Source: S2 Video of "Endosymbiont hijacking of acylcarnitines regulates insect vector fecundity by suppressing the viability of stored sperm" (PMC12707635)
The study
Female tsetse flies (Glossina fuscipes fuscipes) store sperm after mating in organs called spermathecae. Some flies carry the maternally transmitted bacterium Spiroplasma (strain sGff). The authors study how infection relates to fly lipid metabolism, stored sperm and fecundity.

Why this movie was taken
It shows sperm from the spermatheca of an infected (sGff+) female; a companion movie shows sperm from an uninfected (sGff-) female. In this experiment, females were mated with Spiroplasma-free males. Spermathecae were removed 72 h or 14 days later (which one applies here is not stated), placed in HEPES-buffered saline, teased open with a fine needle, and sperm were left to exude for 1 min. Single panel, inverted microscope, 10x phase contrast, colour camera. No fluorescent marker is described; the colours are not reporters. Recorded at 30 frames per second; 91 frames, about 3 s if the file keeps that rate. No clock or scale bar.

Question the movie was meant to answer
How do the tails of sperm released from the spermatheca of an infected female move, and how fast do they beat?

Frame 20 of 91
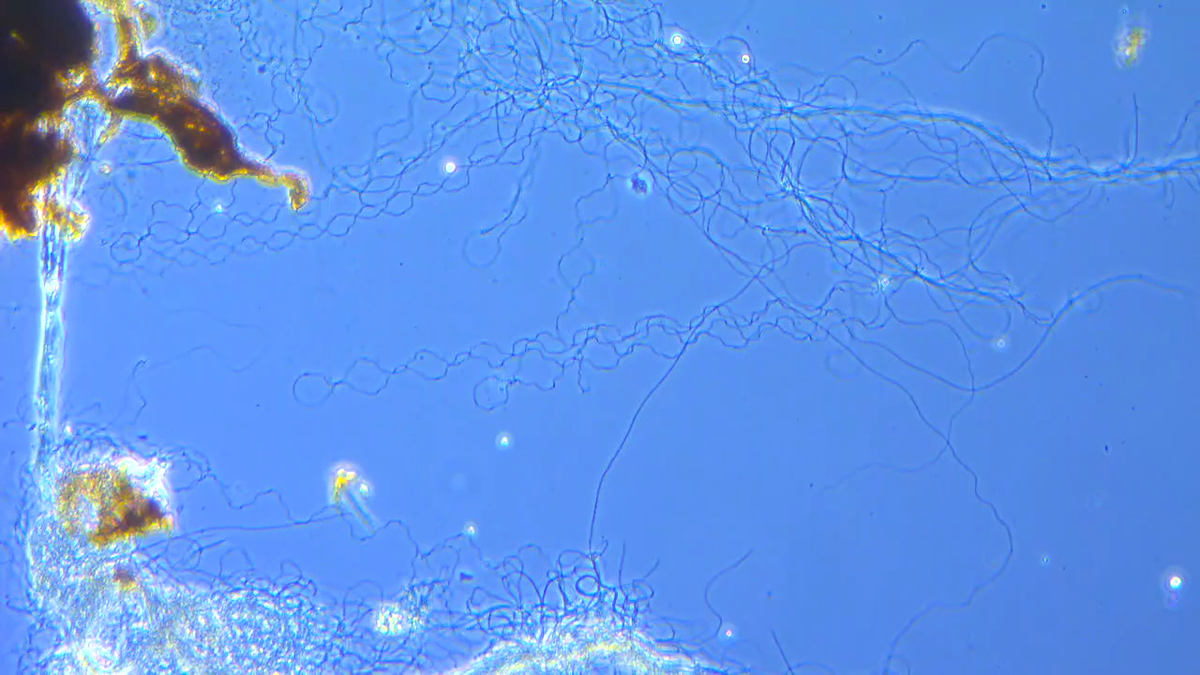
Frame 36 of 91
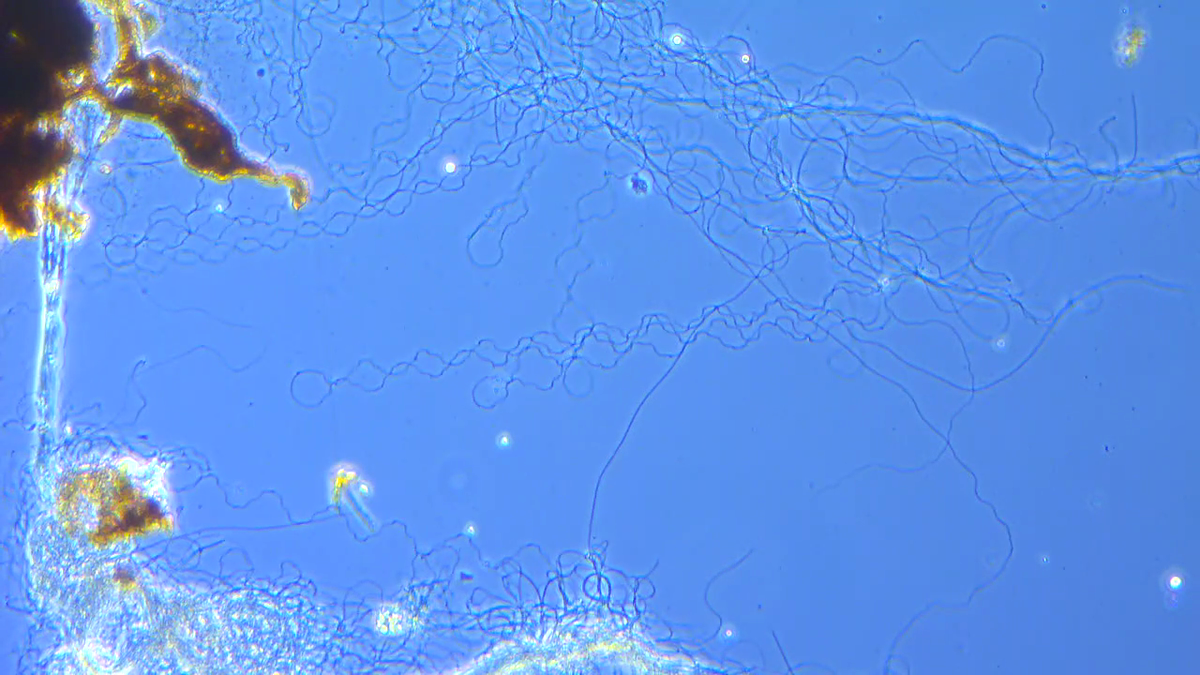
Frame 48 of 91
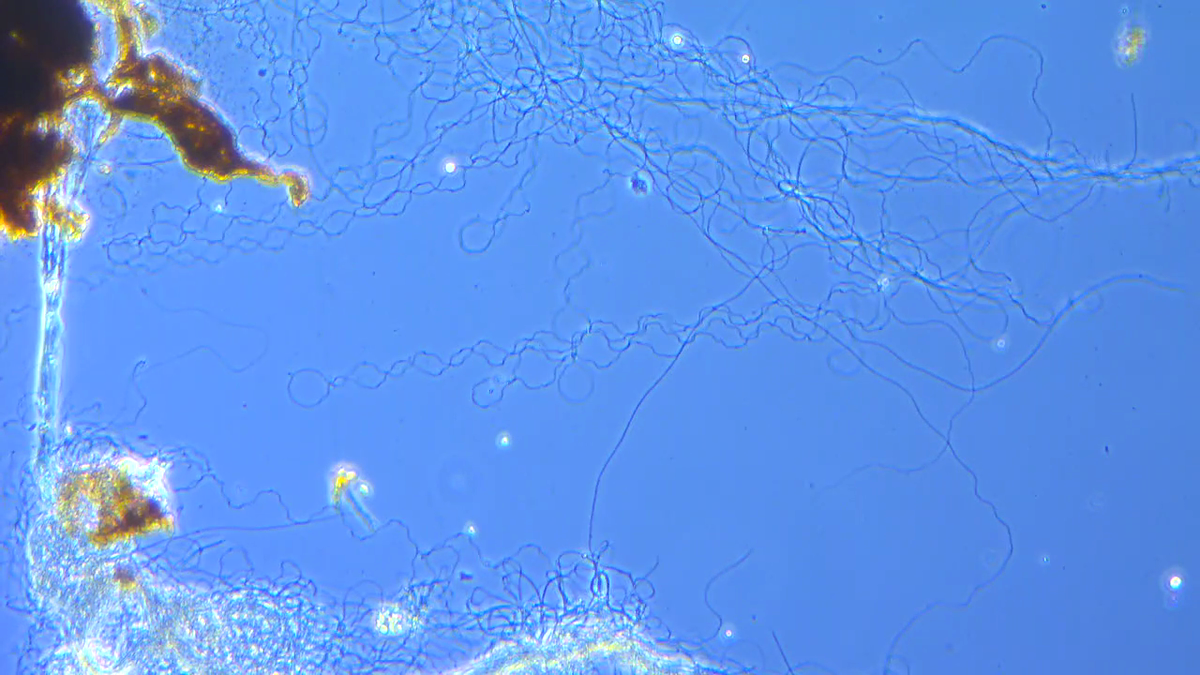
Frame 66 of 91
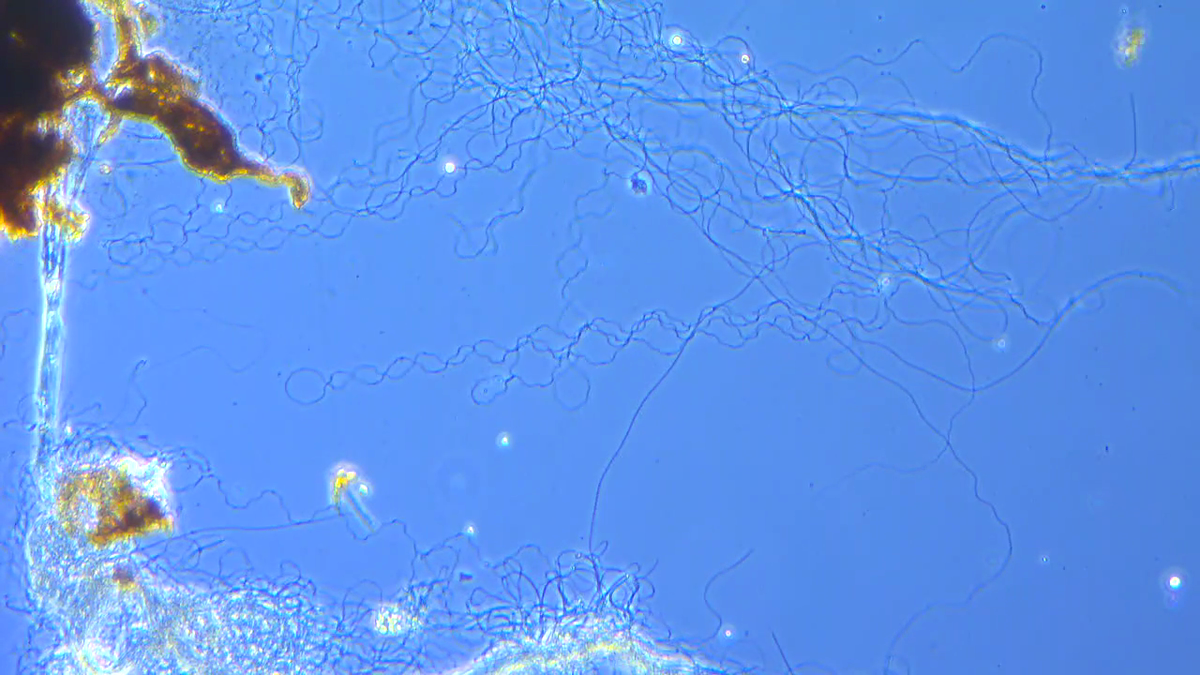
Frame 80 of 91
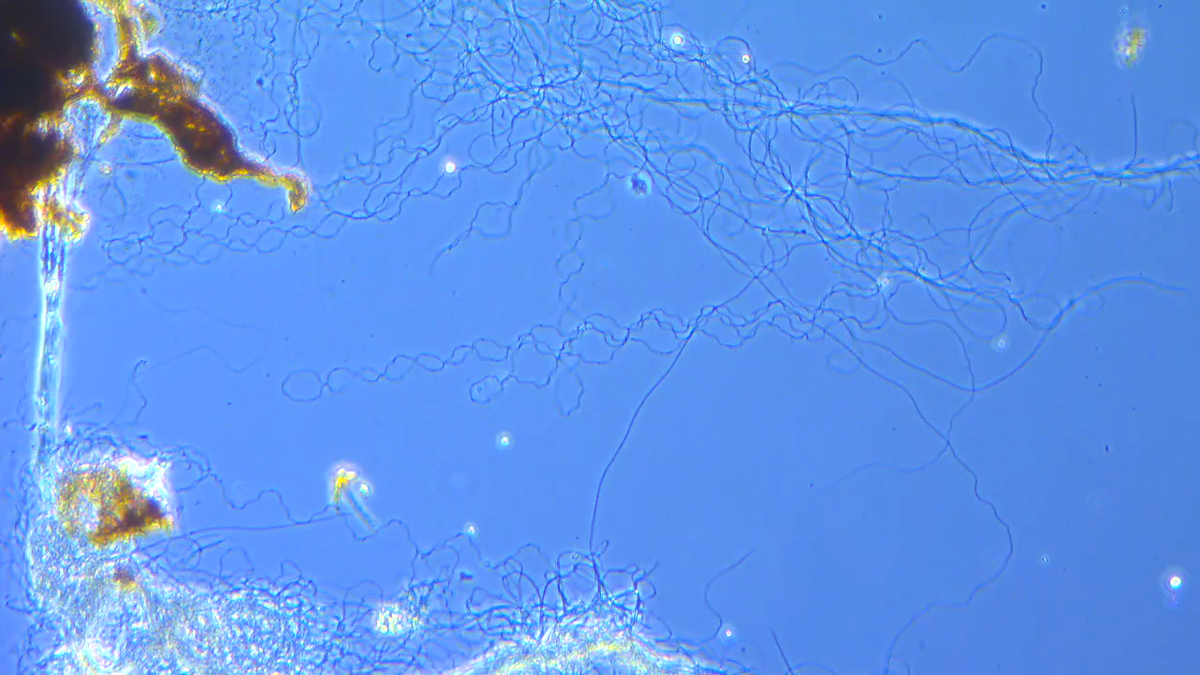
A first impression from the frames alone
A free tail end curls into a loop, rounds up, then pinches to a point within 3 s. The frames show a short hanging end at frames 11-19, a hook by frames 20-26 and a rounded loop from about frame 29. The loop is almost circular by frames 42-60, oval by frame 67, and narrow with a pointed lower tip by frames 83-91. The sequence may show how a looped chain starts: an end folds back on its own limb, and the loop then narrows into a crossed or zipped segment. That would favour one folded tail over two partnered sperm. Spiral curling after osmotic or dissection damage is an alternative, but it should not normally be followed by narrowing and a new point. Folding back is inference, because crossing order and focal depth cannot be seen.

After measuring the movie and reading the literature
A rolling sperm loop, not a curling tail
What looked like a free sperm tail curling into a loop is, in this one case, a loop already present in the first frames that appears to roll, looking like a single line when edge-on, then opening the other way and narrowing again while its tip moves outward.

This is one event in one movie, and depth could not be measured: the movie has one focal plane, no label that separates tails, and 3 s of footage. Within those limits the first reader's story, a free tail end curling back to found a looped chain, does not hold.

Sperm spilled from this infected tsetse female form chains of small loops with a round terminal loop. The shapes described, line, hook, circle, oval, point, are real and smooth through all 91 frames, on a still background. The starting point is wrong. In frames 1-10, before the 'free end', two limbs already meet at the tip. A guide-free peak search finds both in 120 of 130 row-frames, and the fainter limb has ridge strength 1.89, where the highest of 1,152 empty positions gives 0.59.

The gap between limbs then goes from +12.5 px through about zero near frame 14 to -32 px at frames 50-60, and narrows to -16 px. Sharpness passes from the left limb (stronger in 96% of row-frames at 41-50) to the right (100% at 61-91). A loop rolling about its long axis predicts all this: a line edge-on, a circle face-on, a pointed oval between. I put the roll at 0.8. Against it, the guide-free search does not close to zero gap at frames 11-20, the tip also advances about 34 px, and less than a turn is recorded. Opening and closing by bending alone remains a rival at 0.13.

Of four end loops here, two become line-like, this one measured and another judged by eye; the other two only change shape. In the uninfected movie 0 of 2 go edge-on. Looped chains occur in both movies, so chains are not specific to infection, and one movie per condition permits no comparison of rolling.

Something of the original idea survives. The tip arc is unbroken, which favours one contour for both limbs. From about frame 70-74 a crossing and small lobe stand above the loop. It may be a new half-turn wound in by the roll, or an old crossing pushed out of the base; this is untested, and so is what drives the motion.

The source paper reports beat frequency only; the passages and figures examined, including both figures of this experiment, do not show or mention loops. Rolling that changes a sperm's appearance is known in mouse (PMC4354980). What is left as new is its occurrence in a terminal hairpin loop of a looped tsetse sperm chain, for which I found no report. The claimed curl is a projection effect.

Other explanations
1. Free end curls back on itself (first reader): against, two limbs are present in 120 of 130 row-frames before the 'free end' stage, faint limb above the null. 0.04.
2. Preformed loop opens and closes by bending, without a true roll: for, other loops change shape without going edge-on and this one advances; against, limbs swap sides and sharpness. 0.13.
3. Two separate tails sliding past each other: against, the tip arc is continuous in frames 28-74. 0.02.
4. Drift, refocus or codec artefact: against, debris moves 0.45 px or less and the change is smooth over 91 frames. Below 0.01.
Osmotic or dissection damage as the origin of the chains is untested; chains in both movies only argue against an infection-specific cause.

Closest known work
Nearest opened: PMC4354980 (by keyword): mouse sperm roll about their long axis, producing periodic changes in orientation. Same: rolling changes what one camera view shows. Differs, and left as new: a terminal hairpin loop of a looped insect sperm chain, not a free-swimming cell.
PMC8478229 (opened by keyword): same fly and assay, 13.4 against 22.1 Hz for sperm from infected and uninfected males; no loop geometry in the passages returned.
PMC3098850 and PMC10786823 (opened by keyword): Drosophila sperm motility; no looped chain in the passages returned.
PMC10729817 (not opened, abstract): reading human sperm rotation from a single focal plane is limited.
PMC5224516 (not opened, abstract): DNA plectonemes, a geometrical analogy only.

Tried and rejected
Closed-region segmentation of the target worked in only 20 of 91 frames and was replaced by limb tracking. Guides came from the a check kymographs, so that tracking was not blind; a guide-free version confirmed the early second limb and the focus exchange but not a zero gap at frames 11-20. At row 378 after about frame 54 a neighbouring strand is close, so the focus exchange is taken from rows 390-400. The earlier failure on the long chain's end loop was a wrongly placed box, corrected in a check. A check segmented the uninfected upper loop in 7 frames; a larger box gave 90. The free-offset sine did not converge meaningfully. A third loop at the left edge of the uninfected movie is cut by my crop and was not counted. No micrometre values: no scale. Ten searches found no report of looped tsetse sperm chains, in open-access titles and abstracts only.

